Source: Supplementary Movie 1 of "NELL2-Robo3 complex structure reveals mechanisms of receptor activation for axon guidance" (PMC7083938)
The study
The authors examine how NELL2, a secreted protein, acts on growing axons through the receptor Robo3. They combine protein structures and binding measurements with live imaging of cultured mouse spinal cord neurons exposed to gradients of NELL proteins.

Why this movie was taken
It is the wild-type case in the axon turning assay. A dissociated commissural neuron from the dorsal spinal cord of an E11.5 mouse embryo, grown on poly-D-lysine and N-cadherin, sits on the bridge of a Dunn chamber, where a NELL2 gradient forms (peak concentration 50 ng/ml). The gradient runs from high at the top of the frame to low at the bottom. Single panel, differential interference contrast (DIC), no fluorescent marker, so grey levels show relief and not a labelled protein. The movie covers 2 h. The methods give one image every 2 min, but the file has 91 frames, so the exact time per frame is uncertain. No clock or scale bar is visible in the first and last frames.

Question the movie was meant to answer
How does the axon of a wild-type commissural neuron behave over 2 h in a NELL2 gradient, including its direction of growth?

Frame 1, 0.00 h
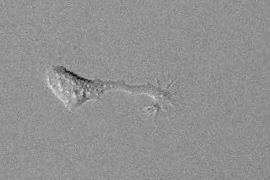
The neuron is choosing its path with its growth cone, the motile axon tip where actin-based filopodia and thin lamellae probe the surroundings, adhesion to N-cadherin gives traction, and microtubules advance behind to consolidate new axon. In the embryo, commissural axons grow ventrally toward the floor plate before crossing the midline. Other work shows that NELL2, made in the motor columns, repels these pre-crossing axons through Robo3, helping keep them out of that territory. This assay isolates that response: if NELL2 steers the axon, unequal receptor signalling across the growth cone should bias protrusion and adhesion toward the low-NELL2 side, bending the axon down-gradient.

At the start, the neuron is already polarised and well attached, with a broad, granular, organelle-rich soma tapering into a single short axon. The axon runs mostly across the gradient, with its distal end tilting slightly toward lower NELL2, so its two flanks meet different concentrations. The growth cone is active and spread, with fine filopodia reaching up-gradient and forward and a thin, lobed protrusion on the down-gradient side. Both sides are therefore still being explored. The initial tilt cannot be credited to NELL2, because one frame gives no history; later growth must be judged against this starting direction.

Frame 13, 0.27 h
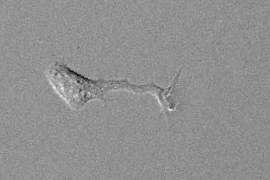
The growth cone is remodelling rather than advancing, and its turns toward low NELL2 form and dissolve within minutes. Over about a quarter of an hour it cycles through spreading, withdrawal to a narrow, compact tip near 0.13 h, and renewed spreading. At 0.16 h the whole distal axon hooks steeply down-gradient behind a fan of filopodia, but one frame later the hook has opened out and a filopodium again reaches up-gradient. The cone ends forked, with a thick arm pointing down-gradient and a long, slender process reaching up-gradient. The outermost tip gains little ground, and the soma stays anchored.

The distal axon is more bent toward low NELL2 than at the start, though its angle has swung throughout. Probably actin protrusions on this side are held by N-cadherin adhesions long enough for cytoplasm, perhaps with microtubules, to enter and thicken the arm, but DIC cannot show these steps. This fits Robo3-dependent repulsion, yet the long up-gradient process shows that NELL2 has not abolished probing on the high side. Spontaneous turning remains possible, and the brief withdrawal could be ordinary growth-cone cycling rather than NELL2-induced collapse.

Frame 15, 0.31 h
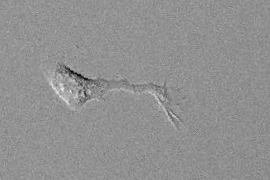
The growth cone has shifted its longest protrusions to the low-NELL2 side. The long up-gradient process first gives way to fine filopodia pointing up-gradient and forward, beside a small ring-like fold, probably a ruffling lamella. These then withdraw or fade, leaving a short up-gradient spike and faint forward fringes, while two long, straight processes extend obliquely down-gradient beyond the previous tip.

This switch takes only a few minutes, which suits actin filopodia: polymerisation at their tips outpaces retrograde flow on one side, while protrusions on the other side are pulled back or lose adhesion. Stronger Robo3 signalling on the high-NELL2 flank could cause that imbalance, but normal filopodial turnover could too.

The new processes are scouts, not yet axon. The thick, blunt end of the earlier arm was lost as they formed, which weakens my suggestion that it was being consolidated by microtubules. The bend behind it persists, and the soma stays anchored.

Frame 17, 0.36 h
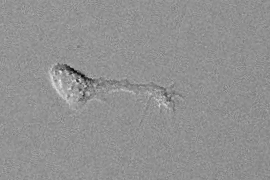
The growth cone has given up its two long down-gradient scouts and rebuilt a broader front, still mostly on the low-NELL2 side. Within one frame the pair is reduced to a short, stout spike, while a faint fringe, probably thin lamella and filopodia, spreads along the down-gradient flank of the distal axon. By 0.36 h the tip is a compact, granular mass with short filopodia, mostly pointing down-gradient and forward, and a long, fine filopodium extends down-gradient from the shaft behind it.

The rapid loss confirms that the scouts were not axon. Retrograde actin flow probably outran polymerisation, or their adhesions failed. The granular mass suggests that thicker cytoplasm, perhaps with organelles, has moved into the down-gradient side, a better candidate for lasting growth. The sharp bend has softened into a gentler slope, as it did after the 0.16 h hook, so the distal axon still swings freely on its adhesions. Small up-gradient filopodia remain, so the bias fits repulsion but is incomplete, and ordinary turnover could still explain it.

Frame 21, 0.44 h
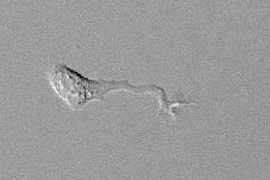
The neuron extends a smooth segment down-gradient that may be starting to become axon, though the new tip is still choosing a direction. The granular mass first narrows into a tapered tip aimed at low NELL2, while a single thin filopodium rises up-gradient from the bend and is gone by the next frame. The tip then spreads abruptly, with filopodia on both sides and a longer process reaching forward. By 0.44 h the granular swelling has disappeared, leaving a smooth, slender segment that descends steeply to a small fork, with a long arm across the gradient and a stubby one down-gradient.

This resembles consolidation: the cone's contents probably moved forward or dispersed while its margins withdrew around bundled microtubules. Thinning under tension would look similar. The softened bend I noted at 0.36 h was temporary, since it is now sharper than before. The descending segment fits repulsion better than brief filopodia do, but the cross-gradient arm shows that steering is unfinished, and spontaneous turning remains possible.

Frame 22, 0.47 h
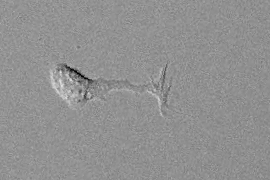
The growth cone has reopened the choice that seemed to be closing, sending filopodia back toward high NELL2 while one process still points down-gradient. Within about one frame interval, the cross-gradient arm and the small fork are lost, apart from a faint thread reaching forward, and a cluster of straight filopodia fans up-gradient from the bend, the longest reaching far above the axon. The smooth descending segment has become part of this spiky front, leaving a slender tip aimed at low NELL2.

The segment was therefore not consolidated axon, because it can still remodel into motile growth cone. Probably bundled actin polymerised rapidly along the bend, although the lost arm swinging upward could also contribute. The burst argues against a simple block on protrusion on the high-NELL2 side. If Robo3 is steering here, it may instead shorten the lifetime or adhesion of these filopodia, so their persistence is the telling test. The axon has gained no forward ground, and the soma stays anchored.

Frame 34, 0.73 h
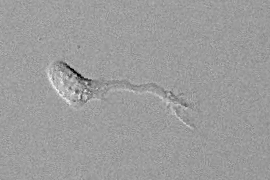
The axon gains only a little provisional length while its shaft, as well as its cone, sprouts side processes on both flanks. At 0.49 h a long, forked process stands on the high-NELL2 side of the shaft behind the bend, and it has vanished by the next frame. A second up-gradient set forms at the cone by 0.56 h, and at 0.58 h a single straight process rises from nearly the same shaft stretch. At 0.60 h long processes on both flanks angle back toward the soma, probably carried by retrograde flow. By 0.67 h a short, stout branch projects down-gradient from mid-shaft, but one frame later it is gone and the cone is a ring-like mass. By 0.73 h the cone has opened into two arms, the longer one down-gradient.

The shaft is probably still rich in actin that can build branches, so protrusion is not confined to the tip or to one side. Smooth shaft now ends only slightly beyond its starting reach, and the advanced leading edge is almost all protrusion.

The persistence test I proposed is not decisive: processes on both sides were lost within a frame or two, including the down-gradient branch and tip. Any Robo3 bias may instead act on which protrusions are converted into axon. The oblique course fits repulsion, though it also continues the initial tilt, and the new arms may yet retract.

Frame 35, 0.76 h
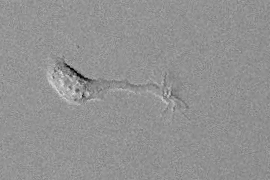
The growth cone has dropped its two-arm layout and gone back to probing in all directions, so the arms at 0.73 h were another trial rather than new axon. Within about one frame interval the long down-gradient arm is lost. In its place, a compact knot near the old fork sends out a straight filopodium up-gradient, a curved process forward, and several short, fine filopodia down-gradient.

Probably the arm's adhesions failed and its actin was pulled back, while new filopodia polymerised around the knot. The smooth shaft behind largely holds, so the recent lengthening is mostly kept even though its leading edge has fallen back.

More filopodia point down-gradient, but the up-gradient one is among the longest, so this frame gives only weak support for NELL2 repulsion. The soma stays anchored; its up-gradient end looks slightly frayed, perhaps from membrane ruffling or a small focus change.

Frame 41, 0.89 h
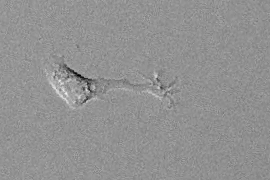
The growth cone briefly commits to a down-gradient turn, then loses it and ends without net advance. It first raises a thick, crooked arm up-gradient at 0.78 h, then compacts and sends a long filopodium straight ahead. By 0.82 h the cone has opened toward low NELL2, with a long process angled back toward the soma, and at 0.84 h the whole distal axon hooks steeply down-gradient. One frame later the hook is gone and a long, straight process points up-gradient; this too shortens, leaving a splayed cone with a stubby up-gradient arm, a forward fork and a curled down-gradient process.

The hook involved thick axon, so it fits repulsion better than filopodia alone. Its rapid loss, like that of the 0.16 h hook, suggests weak distal adhesion and contractile recoil before microtubules could stabilise it, though DIC cannot show this.

Protrusions now arise slightly nearer the soma, so the lengthening I called mostly kept at 0.76 h is partly reversible. The soma's frayed up-gradient margin persists, making membrane ruffling likelier than focus change.

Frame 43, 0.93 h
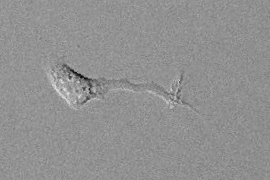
The axon is recovering ground and bending toward low NELL2, this time with its thick shaft. The splayed cone first resolves into two straight processes, one running forward across the gradient and a longer one reaching steeply down-gradient. By the next frame that layout has gone. Smooth, broad shaft now arcs obliquely down-gradient to a small granular knot slightly beyond the old fork, and a long, fine filopodium extends ahead on the same slope.

Probably traction from the two processes pulled the cone along an intermediate course while cytoplasm, perhaps with microtubules, filled in behind. The forward process could also have swung down to become the new leading filopodium.

The setback at 0.89 h was therefore brief. This shaft bend fits repulsion, but a similar hook was lost within one frame, so it must persist to count as a turn. Two filopodia, one long, rise from the knot up-gradient, so the cone still probes the high-NELL2 side.

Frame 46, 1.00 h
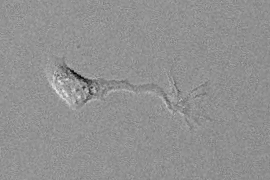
The axon is holding its bend toward low NELL2 and making it steeper, so this turn has now outlasted the hook that vanished at 0.89 h. The long leading filopodium first gives way to a thick, straight process pointing obliquely down-gradient. That process then thins, but the smooth shaft behind it keeps its curve, and by 1.00 h it descends steeply to a cone base slightly farther down-gradient than the knot at 0.93 h. Probably the process pulled on N-cadherin adhesions long enough for shaft cytoplasm, perhaps with microtubules, to follow.

Meanwhile the cone fans out widely on both sides. Its longest, clearest filopodia point up-gradient and forward, with a similar number of fainter ones reaching down-gradient. The shaft is therefore turning down-gradient although the high-NELL2 side is still probing hard. This supports the idea that any Robo3 bias acts on which protrusions become axon, rather than on where filopodia form. Spontaneous turning is still possible, and the up-gradient fan could yet pull the tip back.

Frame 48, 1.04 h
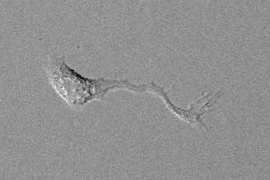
The axon is turning its recent bend into length, growing forward and further toward low NELL2 in the fastest clear advance for some time. Within one frame interval the wide fan collapses into a narrow, wedge-shaped cone aligned with the shaft, with one filopodium trailing down-gradient. By 1.04 h smooth shaft crosses ground the fan occupied, ending in a granular cone base beyond its earlier position. Probably forward adhesions held while the flanking filopodia were withdrawn, letting cytoplasm, and perhaps microtubules, move into the cone.

The up-gradient fan therefore did not pull the tip back, as I had warned it might. That strengthens the idea that filopodia on the high-NELL2 side form freely but are less often converted into axon, although spontaneous turning would look the same.

Steering is still open: the cone has raised new, long filopodia forward and up-gradient against a single short one down-gradient, and the most distal shaft is levelling off across the gradient.

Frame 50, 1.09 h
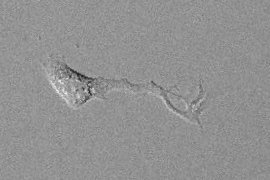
The growth cone is pausing its advance to reorganise across the gradient, while the axon keeps the down-gradient course it has gained. By 1.07 h the forward filopodia have given way to two straight processes aimed directly up-gradient. By 1.09 h these are replaced by one thicker, curved arm on the same side, opposite a short spike pointing down-gradient. The shaft still descends to a tip near, or slightly beyond, its 1.04 h position, and its distal part no longer levels off, so that sign of a change in course did not last.

A fine strand now joins the cone to the old bend on the high-NELL2 side, enclosing a gap beside the shaft. It is probably a filopodium swept back toward the soma, or a retraction fibre still attached to N-cadherin; a thin lamellar edge is also possible.

The thick up-gradient arm tests my selective-conversion idea: if it fills and becomes axon, that idea weakens. So far, only the down-gradient shaft has persisted.

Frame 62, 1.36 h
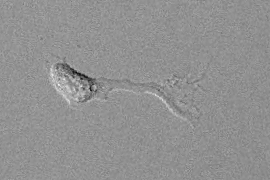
The axon is holding its down-gradient course but has stopped lengthening, while the growth cone probes mainly toward high NELL2. The thick arm I set as a test is gone by 1.13 h, when the cone is a compact granular knob. Up-gradient protrusions then follow in turn: straight processes from the tip, a thin fan, more straight processes, and by 1.31 h a branched arm. The cone also sends single straight processes down-gradient beyond its tip at 1.24 and 1.29 h, and each is lost by the next frame. By 1.36 h the arm has given way to a faint, irregular fringe, probably ruffling lamella and filopodia, along the high-NELL2 flank. The shaft still curves smoothly to a tapered tip close to its 1.09 h reach.

None of these protrusions became axon on either side, so selective conversion survives but gains no support. Adhesion and bundled microtubules probably hold the bend. Such persistent up-gradient activity argues against NELL2 simply suppressing protrusion there, and it could still pull the axon back. The fine strand is also gone, which suits a transient filopodium or retraction fibre. The soma stays anchored but has drawn in the thin margin at its trailing end, as it did briefly at 1.18 and 1.24 h. This probably reflects a lamella withdrawing and spreading again, though a small focus change could add to it.

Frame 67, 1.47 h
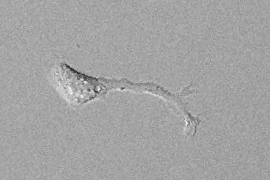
The growth cone has just tried an up-gradient branch and withdrawn it, leaving the low-NELL2 tip as the main leading end. By 1.40 h the earlier fringe has resolved into a stout, branched arm rising from the bend, with a long filopodium toward high NELL2. At 1.42 h this arm carries two curved processes while the down-gradient tip is faint and small. The balance then reverses: by 1.44 h straight processes extend down-gradient as the arm shrinks to a knot, and by 1.47 h the arm is only a tuft of fine filopodia, opposite a compact, granular cone at the down-gradient tip.

Probably the two sites compete for actin, membrane and microtubules. Selective conversion gains support, though one resolved branch cannot exclude chance. The shaft was not wholly passive: its bend has shifted forward, as if pulled by the arm, so adhesion held it less firmly than I suggested. Net advance is slight.

The soma's trailing margin spreads again and its compact outline relaxes gradually into a taper, further evidence of a real shape change.

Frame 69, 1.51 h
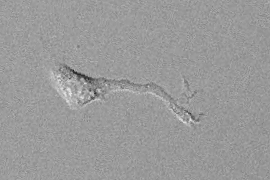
The neuron is filling its low-NELL2 leading end while reopening the up-gradient branch, so the contest I treated as settled at 1.47 h is not. The splayed cone first narrows to a long, fine point, and the distal axon straightens and swings to a shallower slope, probably because a forward adhesion pulled it taut. The segment behind the point is already thicker and granular at 1.49 h, while the point is fully extended, suggesting that cytoplasm and organelles have entered it. By 1.51 h the point has drawn back to a blunt, forked tip with a short filopodium reaching forward. The thickening remains, but the tip lies less far down-gradient than before.

Meanwhile, the tuft near the bend has regrown into a thin, forked process and then a longer, crooked one toward high NELL2. It remains slender and faint where it meets the shaft, as expected of actin filopodia without bulk cytoplasm. This contrast in filling fits selective conversion. Because the thickening came before the tip retracted, it is not simply cone material falling back, although retraction may have added to it.

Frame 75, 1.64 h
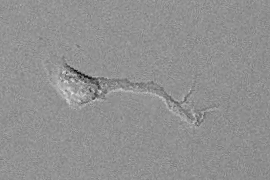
The neuron is holding its low-NELL2 axon without lengthening it, while the growth cone keeps testing exits. The cone bursts into a granular, spiky star at 1.56 h and swings steeply down-gradient by 1.58 h. It then narrows and forks, and by 1.64 h a small, looped cone sends a long filopodium forward and slightly up-gradient. The steep swing was lost within one frame, so it was not a turn. The distal shaft stays thick and granular through most of the interval, which suits cytoplasmic filling.

The up-gradient branch site also stays active, ending with a slender process that remains unfilled. Selective conversion survives, but without new support, since neither side gained axon.

Around the soma's trailing end, a faint fringe spreads beyond the earlier margin while the granular body looks more compact. This is probably a thin lamella, although retraction fibres left by a shifting soma could contribute.

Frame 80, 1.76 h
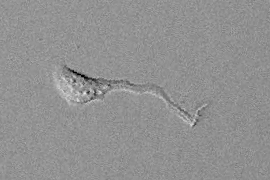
The neuron keeps its low-NELL2 course but gains no length, as the growth cone collapses from a broad probing front to a slender tip. The up-gradient branch fades by 1.67 h and is gone by 1.69 h, while filopodia fan down-gradient and one long, fine filopodium extends that way. That lead is lost in turn: the tip becomes a small star probing several directions, then by 1.76 h a blunt end with one angled process reaching forward and up-gradient.

The distal shaft is now narrow, straight and smooth-sided, so the thickening I took as lasting cytoplasmic filling at 1.64 h was temporary. Its contents may have moved back as tension straightened the segment around its microtubules. Loss of the unfilled branch fits selective conversion, but the down-gradient filopodium failed too.

The soma's trailing fringe first spreads with a ruffled edge, then largely withdraws, which favours a lamella over retraction fibres. Granular material now reaches into the axon base, perhaps organelles shifting forward.

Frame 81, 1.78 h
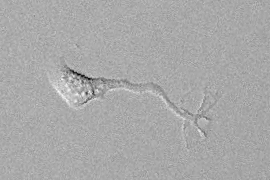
The growth cone has reopened within one frame interval, turning its blunt, nearly bare tip into a five-armed front without adding axon. Two fine filopodia diverge forward and up-gradient, a short one curls forward, a stouter process reaches obliquely beyond the old tip toward low NELL2, and a long, thin filopodium drops down-gradient from the shaft just behind. Actin probably repolymerised at several sites at once, so the collapse at 1.76 h looks like ordinary cycling. The high-NELL2 side still protrudes freely. The stouter down-gradient process is the best candidate for conversion into axon, but similar ones have failed; the shaft just behind the cone has become slightly shallower while its main bend holds.

At the other end, the soma's trailing margin spreads again as a thin, straight-edged sheet, supporting a lamella that cycles. Its granular body now ends sharply before the axon base, so the forward organelle shift I suggested did not last; contraction of the cell body probably drew that material back.

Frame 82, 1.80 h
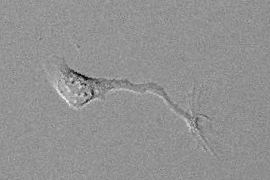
The growth cone is now concentrating its protrusion on the low-NELL2 side, with bulk material following. The stouter process I picked out at 1.78 h now lies in line with a long, straight filopodium reaching well beyond the old tip. The base of that process has filled into a granular mass. Probably the filopodium grew from its tip while organelles and cytoplasm entered behind it, although the stout process could have thinned as it stretched. The distal shaft runs straight into this mass, so the slight levelling noted earlier did not last.

On the high-NELL2 side, the two diverging filopodia have been replaced by fainter, more upright ones, while the curled forward filopodium persists. The fine filopodium behind the cone on the down-gradient side is gone, so withdrawal is not confined to high NELL2. Filling of only the down-gradient base fits selective conversion, but a similar mass at 0.36 h later remodelled, so it must outlast this frame. The soma's trailing lamella still spreads, mainly up-gradient.

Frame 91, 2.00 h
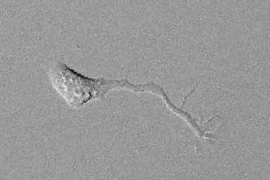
The neuron ends the movie with a modest gain of axon toward low NELL2, reached through repeated overshoot and recoil. The granular mass first spreads into a wedge, splays back into a star at 1.84 h, and by 1.87 h the axon reaches well down-gradient with a narrow, looped tip. By 1.91 h the cone has fallen back to a granular knot near its 1.80 h position, probably because distal adhesions failed under tension. It then splays and forks. At 1.98 h a stout, straight process lies along the axon from an up-gradient knot to beyond the tip, gone in the next frame. By 2.00 h smooth, thick shaft extends about a quarter of a soma length past the old mass. That ground therefore passed into shaft, probably with microtubules following, though its durability is untested.

Several long down-gradient filopodia formed and failed between 1.84 and 1.96 h, while the longest final ones point up-gradient and forward, including one from the shaft's recurrent branch site. Protrusion is not suppressed on the high-NELL2 side, and most attempts fail on both sides, so selective conversion rests on the few that last. Over 2 h, the distal axon has steepened from a shallow tilt to about 45° down-gradient, as Robo3-dependent repulsion predicts, but one wild-type cell cannot exclude spontaneous turning. The soma's up-gradient lamella withdraws early while the cell body stays anchored.

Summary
A commissural neuron steers with its growth cone: actin filopodia explore, N-cadherin adhesions supply traction, and successful protrusions become axon, probably as microtubules enter. NELL2–Robo3 signalling, known from other work to be repulsive [PMC6406018], should bias that process toward low NELL2. Here the axon started nearly across the gradient with a slight down-gradient tilt. For most of the first hour its cone cycled through spreading and withdrawal with little advance. Steep down-gradient hooks at 0.16 and 0.84 h each opened within a frame, and at 0.47 h filopodia fanned toward high NELL2. A slight gain at 0.73 h was lost by 0.89 h. A lasting down-gradient bend then formed between 0.93 and 1.00 h, and the axon advanced quickly by 1.04 h. From then until 1.76 h it held its course with little net gain while protrusions came and went, mostly up-gradient. Overshoot near 1.87 h, recoil by 1.91 h and recovery left a modest further extension at 2.00 h. Over 2 h the axon gained roughly a soma length while the cell body stayed anchored. Growth came in bursts, though frame spacing, and so absolute rates, are uncertain.

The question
The axon grows and turns toward low NELL2. Its distal part steepens from about 10–20° at 0.00 h to roughly 45° down-gradient at 2.00 h, and its tip lies farther forward and down-gradient. The frames at 0.00, 1.00, 1.51 and 2.00 h show this best, because the bend persists in thick shaft; the 0.47 h frame shows that the route was not direct. The companion Robo3-null neuron in the same gradient behaves differently: its axon starts tilted toward high NELL2 and lengthens without ever heading down-gradient. That fits Robo3-dependent repulsion. However, each axon ended on the side toward which it first tilted, and the null axon's new growth also became shallower, from about 30° to 10° up-gradient. One cell per genotype therefore cannot exclude spontaneous turning.

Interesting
First, filopodia formed repeatedly toward high NELL2 (0.47, 1.00, 2.00 h), but none became lasting axon. NELL2 may bias adhesion or microtubule entry more than filopodium formation. I am moderately sure of the pattern, but less sure of the mechanism, since most down-gradient protrusions failed too. Scoring filopodial lifetimes with labelled actin and microtubules, in wild-type and Robo3-null neurons, would test it.

Second, the shaft behind the cone sprouted branches on both flanks: up-gradient at 0.49 and 0.58 h, down-gradient at 0.67 h. From about 1.3 h, up-gradient processes recurred from nearly one spot on the bent shaft (about 1.40, 1.51, 1.64 and 2.00 h). The Robo3-null axon also sprouts transient side branches on both flanks, so sprouting itself does not need Robo3. A competent branch site may persist at the recurrent spot; my confidence is moderate for the location and low for a cause. Imaging actin and adhesion markers in uniform, graded and absent NELL2 would test it.

Third, a probable lamella at the soma's trailing end cycled, spread at 1.07 and 1.69 h but drawn in at 1.18, 1.24 and 1.36 h. It could reflect tension coupling with the axon or independent ruffling. Confidence in any link is low; traction-force imaging or cutting the axon could test it.

